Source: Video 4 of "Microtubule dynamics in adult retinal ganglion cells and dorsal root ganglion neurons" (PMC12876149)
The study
The authors culture retinal ganglion cells and dorsal root ganglion (DRG) neurons from the same adult female Sprague-Dawley rats, let them regrow neurites on poly-L-lysine and laminin, and compare microtubule polymerization in the two cell types by live imaging.

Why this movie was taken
It shows DRG neurons electroporated with EB3-GFP, which binds the growing plus ends of microtubules, so that each growing end can appear as a small moving spot or "comet". Cells were also labelled with MitoTracker; mitochondria are shown in a separate companion movie (Video 5). This file is a single greyscale panel, taken to be the EB3-GFP channel. Spinning disk confocal, 100x objective. DRG neurons were filmed 1 to 3 days after transfection; the exact day is not given. The methods state one frame every 3 s for 3 min, but this file has 81 frames, so its timing is uncertain. No clock or scale bar is printed.

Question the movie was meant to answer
How does the EB3-GFP signal behave along DRG neurites, and how does it relate to the mitochondria imaged in the same cells?

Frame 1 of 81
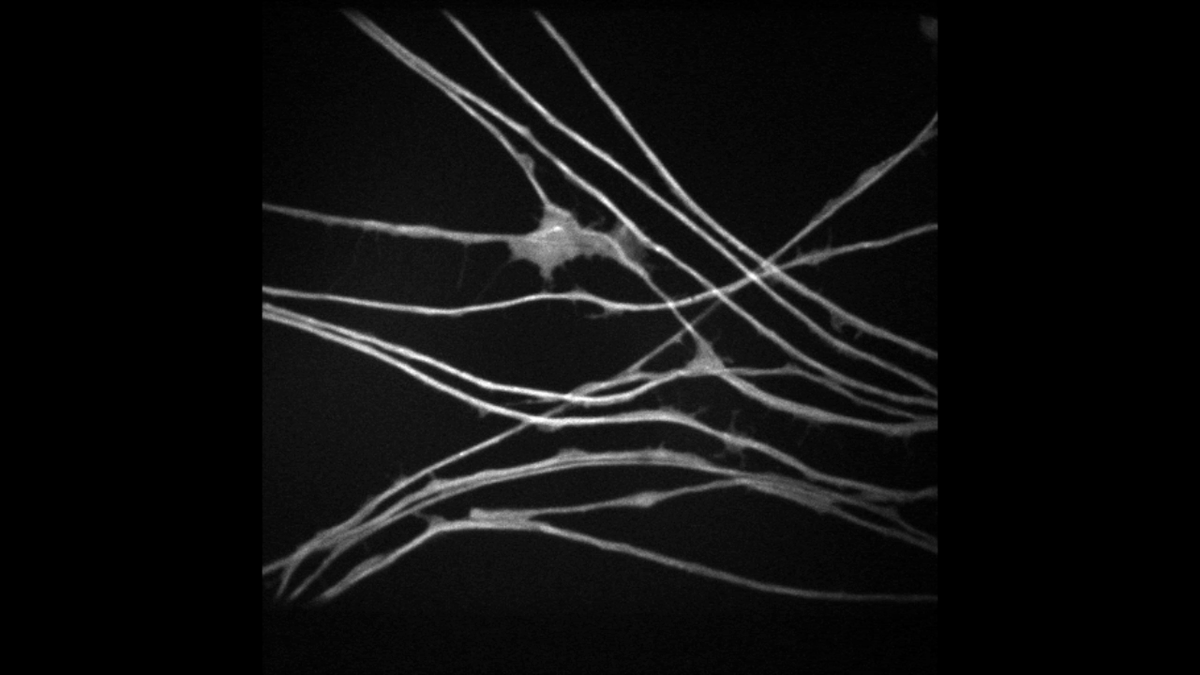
Adult DRG neurons have regrown a mesh of long neurites on laminin, running alongside and across one another. Each is supported by overlapping microtubules whose plus ends alternately grow and shrink; in DRG axons studied elsewhere, most plus ends point away from the soma. EB3 recognises the GTP-like cap of a growing end, so EB3-GFP should form a comet that travels with polymerization and fades when growth stops. The movie asks where and in which direction such ends grow, and the companion channel asks how this relates to mitochondria, which use the same tracks and could supply local energy.

At this moment EB3-GFP fills the neurites almost continuously, with few discrete comets. Probably much of it is soluble or, if expression is high, bound along the microtubule lattice, which would mask individual growing ends. One neurite widens into a flat, spiky expansion with neurites leaving it, perhaps a branch point or a growth cone-like region; it is small for a DRG soma and shows no clear nucleus. Inside it, a short bright streak could be a growing end or a small microtubule bundle, and only movement will tell. Fine side protrusions, probably actin-based filopodia, suggest that the shafts still remodel their edges.

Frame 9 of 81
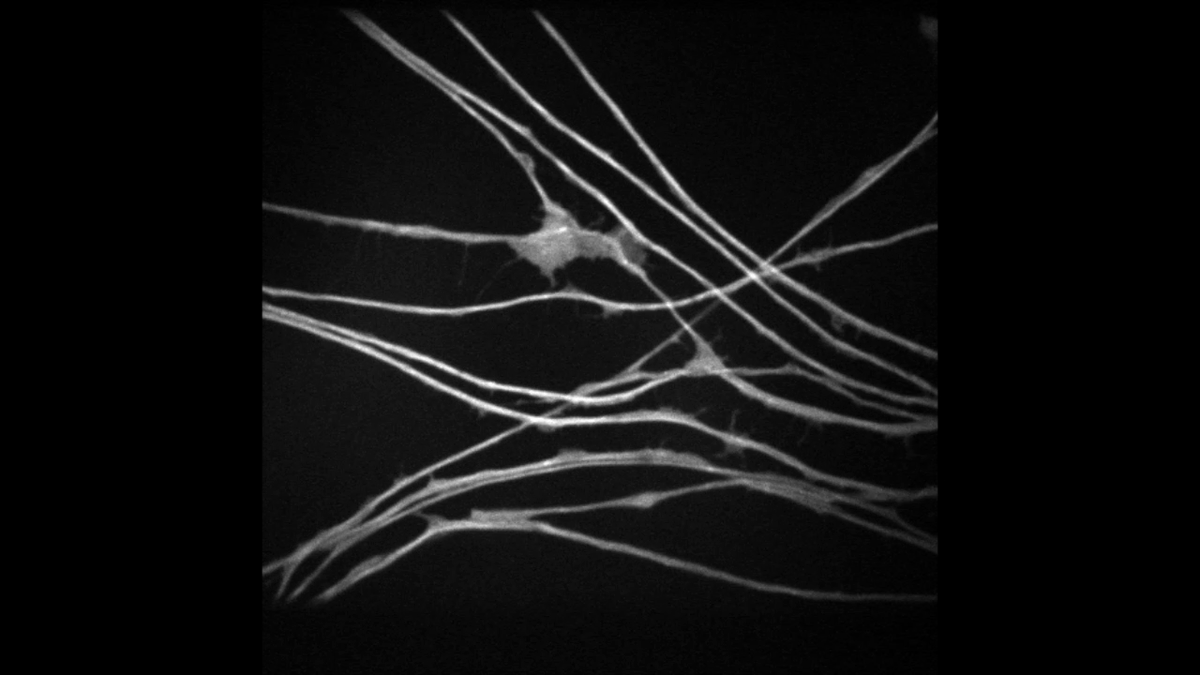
Microtubules are already polymerizing in this mesh, against a bright background. In the lower bundle a short EB3-GFP comet begins to advance along one neurite, as expected of a growing plus end. Inside the expansion the bright streak is not fixed: its leading tip creeps forward by about one neurite width over the first few frames, fades, and a new bright tip shows on the same line. The faint line left behind is probably a microtubule or thin bundle that carries EB3-GFP along its length and guides successive growing ends. This tip moves away from the long neurite that enters the expansion's side and toward the curved shaft, opposite to the comet in the bundle.

The neurites also reshape their edges. The expansion draws its blunt lower lobe into a narrower, tilted tip, and its thin sheet next to the neighbouring neurite becomes fuller. On the neurite just below, a hooked side protrusion persists at first, then shortens to a stub. These moves probably reflect local actin assembly and withdrawal; EB3-GFP here only outlines the cytoplasm, so it cannot show actin directly.

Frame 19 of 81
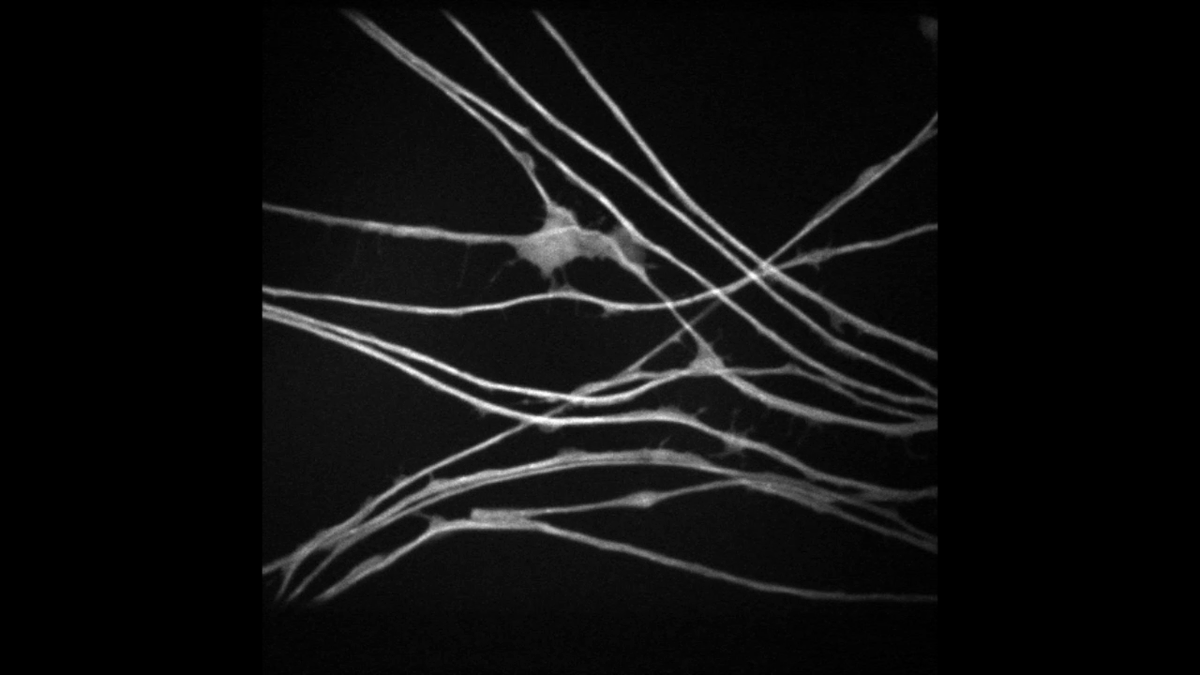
The expansion is probing its surroundings with fine, probably actin-based protrusions, and some now reach a neighbouring neurite. The narrowed tip of its lower lobe lengthens toward the neurite below, and by the end two thin processes span the gap. In this projected view they seem to touch it, but the movie cannot show whether they adhere; one of them meets a small peak on the neurite, so that neurite may have contributed it. The lobe itself pulls back and becomes blunter. A swelling appears near the base of the long side filament while its faint outer part still reaches toward the neurite below, so material is probably being fed into it from the expansion.

Inside the expansion, a second bright tip runs along the line of the streak, in the same direction as before, and leaves a longer, fainter line behind. That fits one growing end after another following the same microtubule or bundle. Along several straight neurites, including the lower bundles, comets can now be followed for ten or more frames, and all travel the same way. If these are axons with plus ends outward, their tips lie in that direction.

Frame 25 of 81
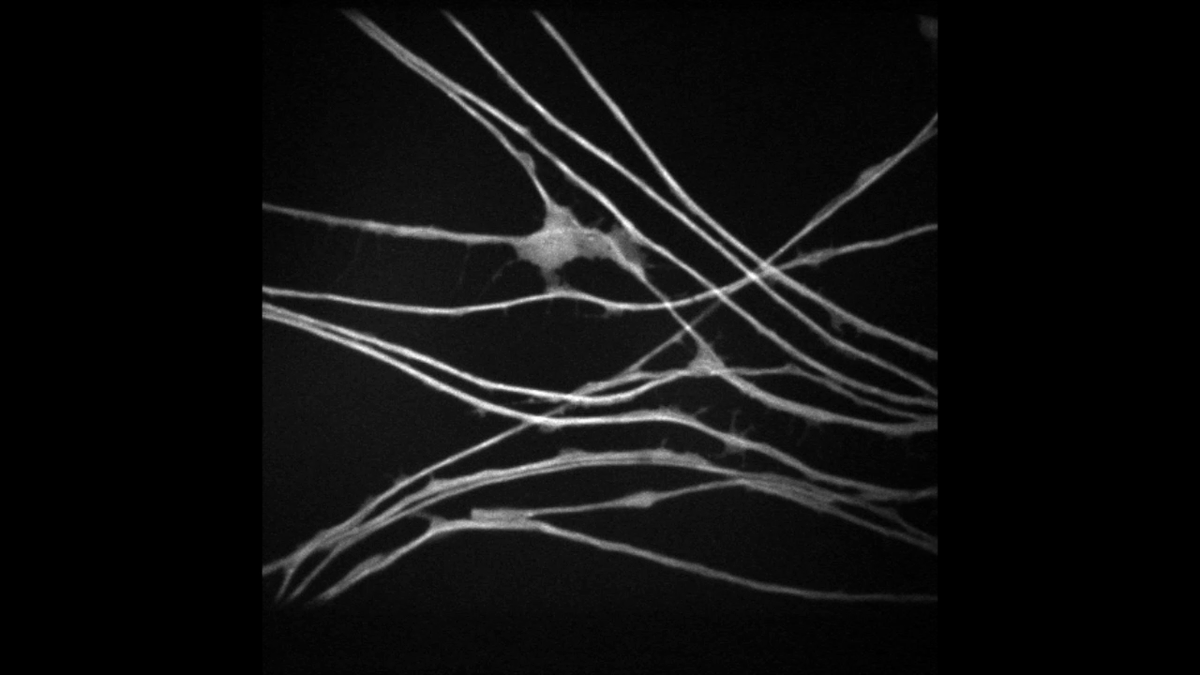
The expansion is filling in its link to the neurite below. The two thin processes that spanned the gap stay separate at first, with a clear space between them; that space then closes from the neurite side toward the lobe, and by the end a single broader bridge joins the two. A thin, probably actin-driven sheet spreading between the filopodia fits this better than two filopodia zipping together, though both remain possible. That the bridge persists and thickens favours adhesion over a passing touch, although membrane contact lies below this resolution. The EB3-GFP within it is diffuse, so cytoplasm has probably entered, but no comet shows microtubules growing in.

Elsewhere on the expansion, the swelling on the long side filament flattens and moves outward, and the sheet at the far side turns ragged, so its other edges are still remodelling. The internal line persists for most of the interval, with one brief bright tip, then largely fades to a short remnant; depolymerization, EB3 unbinding or movement out of focus could each explain this. Along the straight neurites comets keep advancing, all in one direction.

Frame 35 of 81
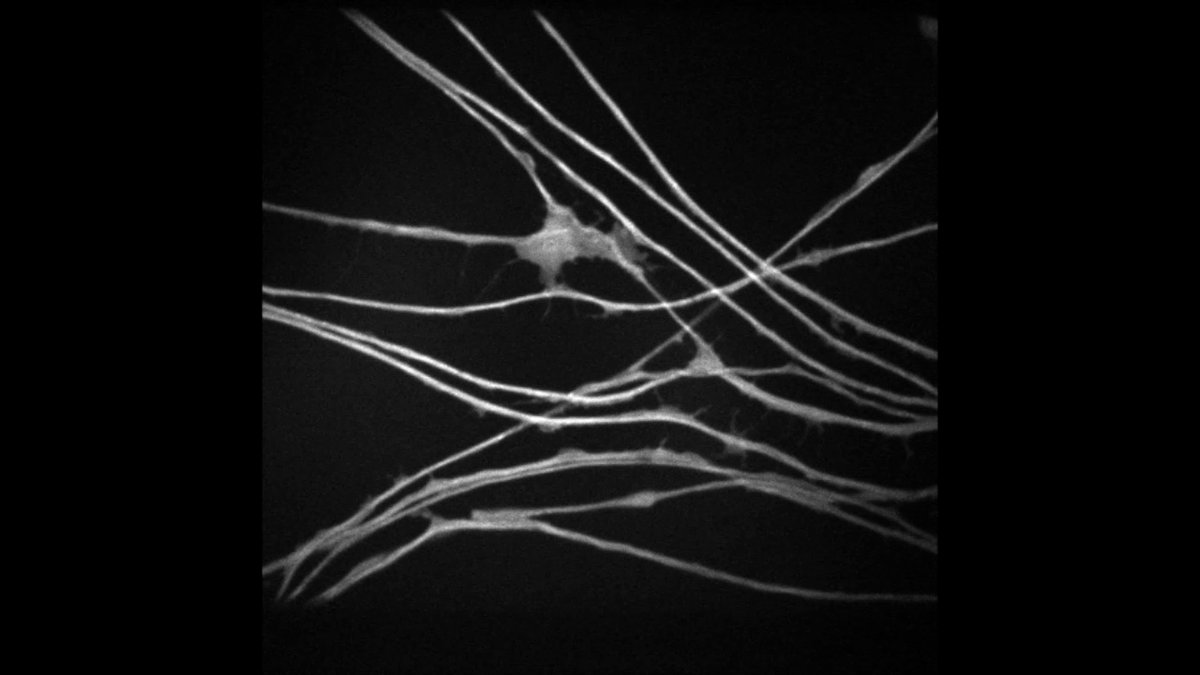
The expansion keeps its bridge to the neurite below and seems to begin pulling on it: by the end the shaft bows slightly toward the bridge, while neurites elsewhere hold still. A small pore has already opened at one side of the bridge and enlarges, so the sheet within it is thinning in one place even as the contact holds. On the far side of that neurite, opposite the bridge, one of two short spikes lengthens clearly from about midway. It could be a filopodium of the expansion that has crossed it, or the neurite's own protrusion, perhaps favoured by contact; overlap hides its origin.

The swelling on the long side filament disperses, leaving it straighter and more even, while a bent process grows from the opposite edge. The thin sheet against the neighbouring neurite is redrawn with a sharper, notched margin.

Inside the expansion, another bright EB3-GFP tip starts back along the line of the streak and advances by about two neurite widths toward the curved shaft before dimming. This is comet behaviour, so microtubules in the expansion are growing in that direction. Comets in the straight neurites run the opposite way.

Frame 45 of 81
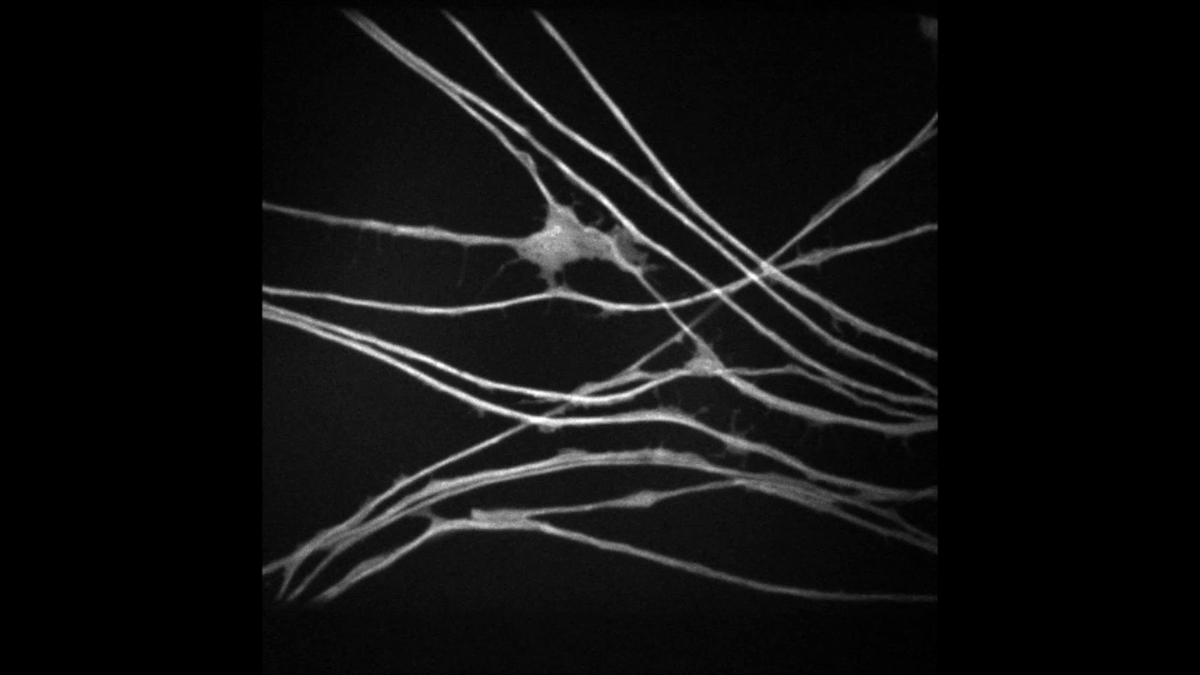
The expansion is losing its grip through the bridge while keeping the contact. The neurite below is bowed most toward the bridge early in this interval; the pore then widens, the bridge thins to two strands that both still reach the neurite, and the shaft starts to move back. Thinning and easing together suggest that the bridge carries tension, although the movie does not measure force. Probably the thin sheet between filopodia withdrew, and no visible microtubule bundle has stabilised it. In olfactory axons in culture, shafts adhere and separate through a contest between adhesion and tension (PMC5478281); a similar balance may act here.

The longer spike on the far side of that neurite peaks and then shortens to a stub, so it was mainly a transient probe, whichever cell made it. The long side filament again carries a denser stretch near its base.

Inside the expansion, the comet on the streak line ends, and short bright spots flicker near one point without advancing. A growing end may be pausing or repeatedly failing there. In the straight neurites several comets continue in their common direction.

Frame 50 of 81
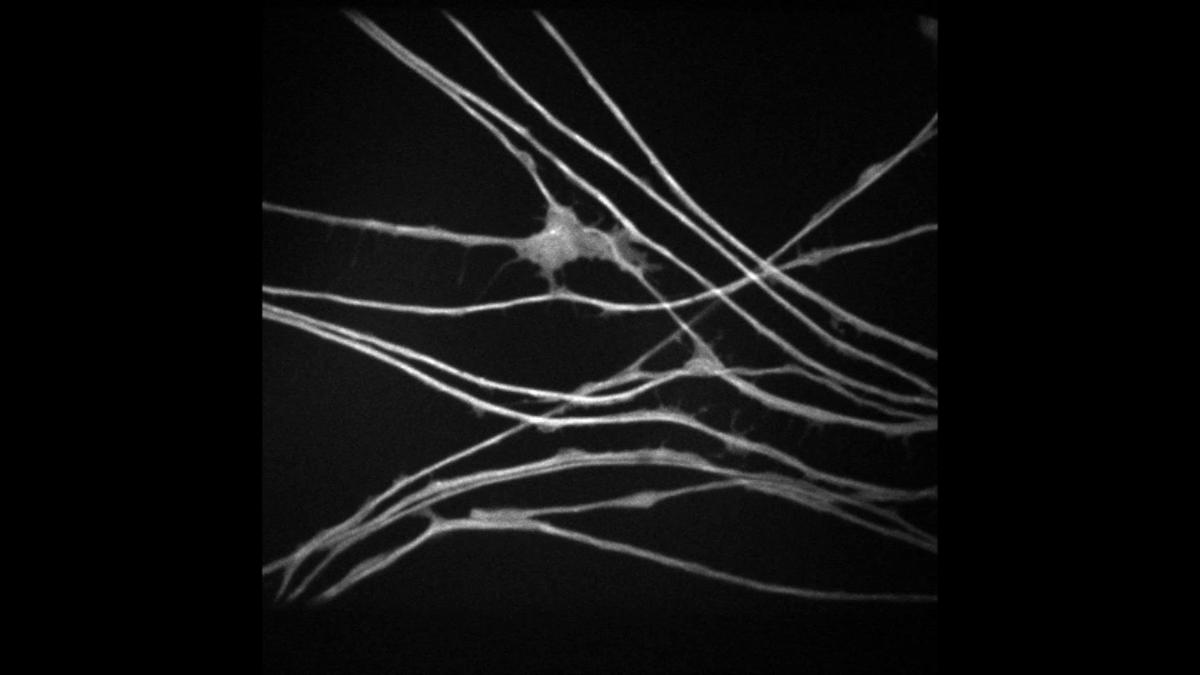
The expansion holds its contact with the neurite below while the neurite eases away from it. Both strands of the bridge still reach the shaft, the gap between them stays open, and the shaft continues to straighten from its bowed position. Attachment therefore does not require the broad sheet seen earlier, and the pull through these strands is probably weaker. No microtubule bundle can be seen entering them.

On the opposite side, the thin sheet beside the neighbouring neurite fills in near the curved shaft and ends with more distinct finger-like tips, probably through local actin assembly. The long side filament becomes straighter and more even along its length.

Inside the expansion, the compact spot lingers at one place and fades; at the end a brighter one appears slightly farther back on the same line. A new growing end starting behind the old one would look like this, and only its advance can confirm it. Comets in the straight neurites again run in one shared direction, one of them in a single thin neurite where it stands out clearly.

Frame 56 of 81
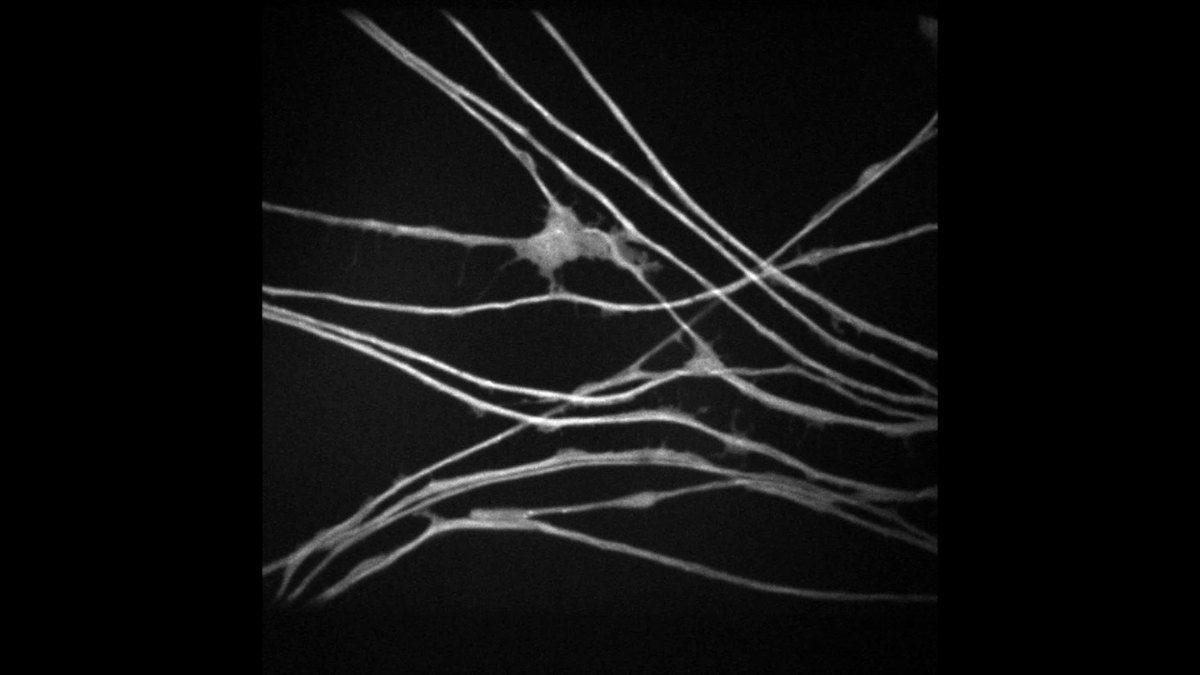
The expansion keeps its anchor on the neurite below while paring back the sheet on its opposite side. Both strands of the bridge still reach the neurite and look finer by the end, with the gap between them open. A few thin, probably actin-based strands therefore seem enough to hold the contact for this long, still without a visible microtubule bundle entering them. A narrow gap opens between the sheet and the neighbouring neurite, and its finger-like tips give way to a knobbed, branched process. Local membrane withdrawal between surviving actin-rich protrusions could produce this, although a slight focus change may add to it.

Inside the expansion, the new compact spot advances toward the curved shaft by about one neurite width over these few frames, dimming a little. Its steady step along the same line as earlier tips makes it a growing microtubule end rather than a stationary cluster. In the thin neurite near the lower edge of the mesh, a bright comet advances along a shaft with little background, in the direction shared by comets in the other straight neurites.

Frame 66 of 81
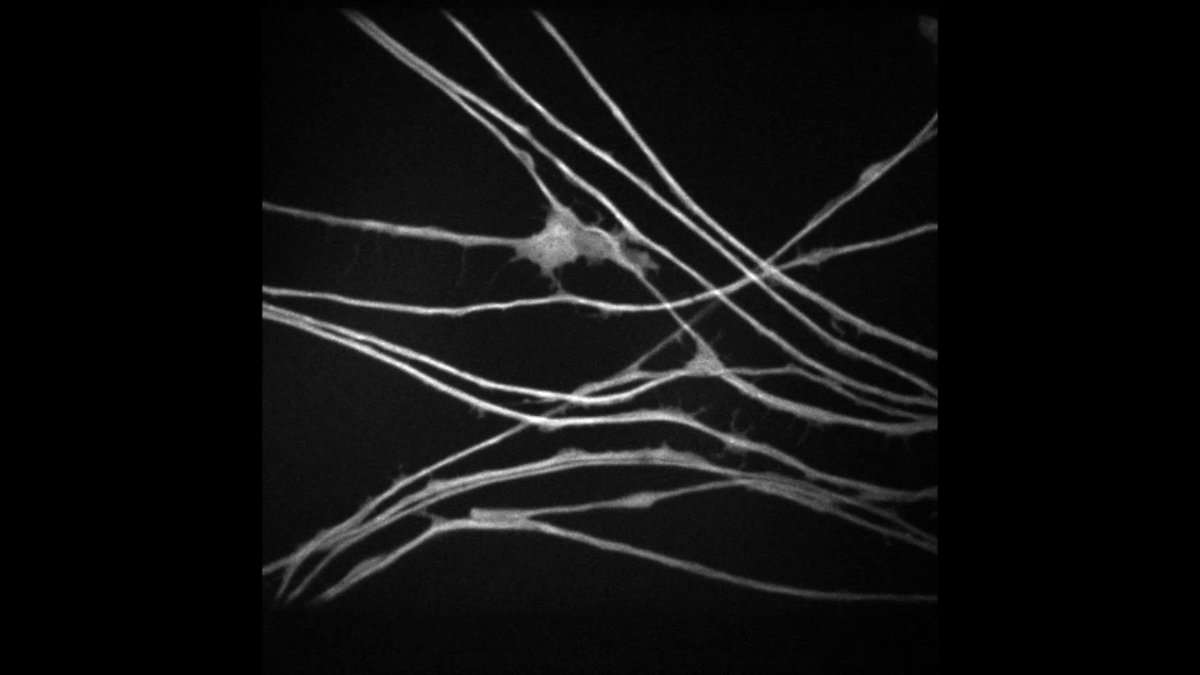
The neurite below springs away from the expansion, and the contact survives. Within about five frames its shaft moves back by roughly half a neurite width at the contact, then stops in a straighter course, while other neurites do not shift. The strands narrow at the same time and by the end appear mainly as one slender, tilted process. This abrupt recoil is best explained by a partial release of tension, perhaps as one adhesion or strand let go. The shaft is thus flexible enough to be bent by a thin contact, and adhesion at a small site seems to suffice to keep it.

Other margins move independently. The knobbed process beside the curved shaft smooths into a broader, pointed lobe, probably as membrane refills between its tips. The protrusion hanging from the neurite that enters the expansion thickens at its base, and fine spikes lengthen on a neurite below the triangular junction.

Inside the expansion, the growing end continues along its line toward the curved shaft for about one more neurite width, then fades. On the neurite in contact with the expansion, a comet advances toward the contact site, in the direction of comets elsewhere.

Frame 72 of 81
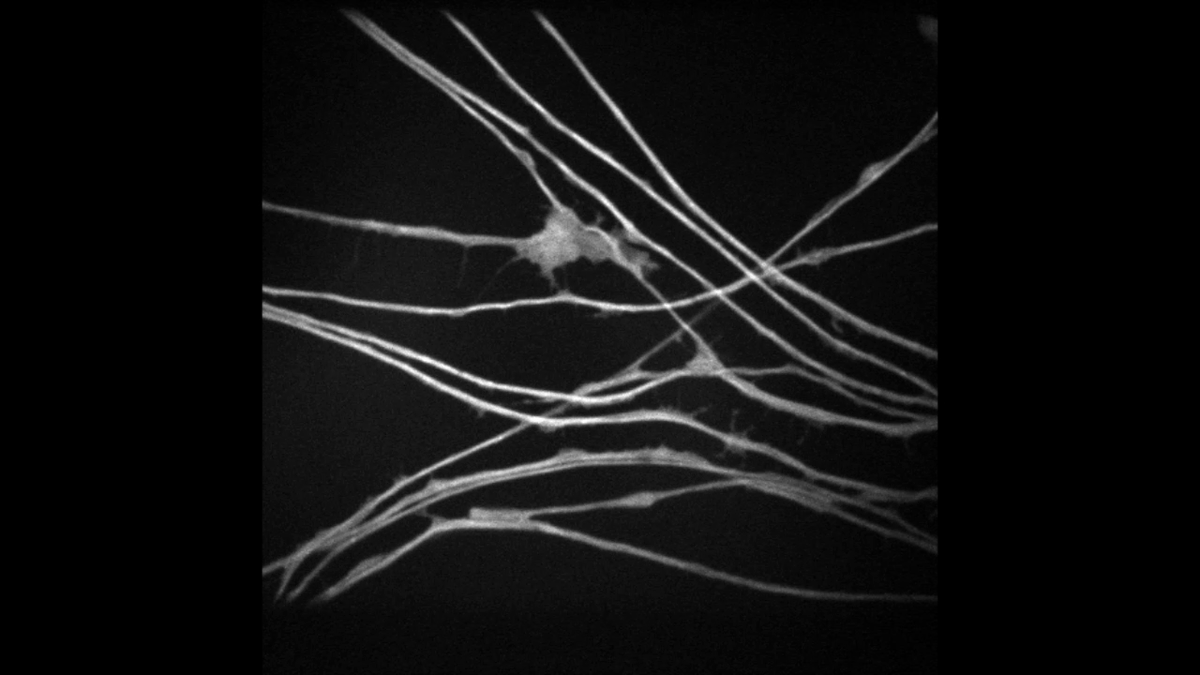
The expansion keeps its tether to the neurite below, but the contact is splitting again into fine strands. The single tilted process thins, and by the end a shortened lobe tip stands beside a separate, faint strand that still reaches a small peak on the neurite. Two filopodia that had lain close together may have separated, although a new filopodium could also have formed. The shaft stays in the straighter position it reached after its recoil, so little pull can now act through these strands, although a small residual force might still hold the peak.

Elsewhere, the process on the expansion's upper edge ends with a forked tip, and the lobe beside the curved shaft turns more ragged, probably through local actin turnover. The protrusion hanging from the incoming neurite gains a broader base.

Inside the expansion, small EB3-GFP spots appear on the old line for single frames and do not form a track. On the neurite in contact with it, the comet keeps advancing, brightens close to the contact site and then disappears. A growing end may have stalled there, but one case does not show that the contact stopped it.

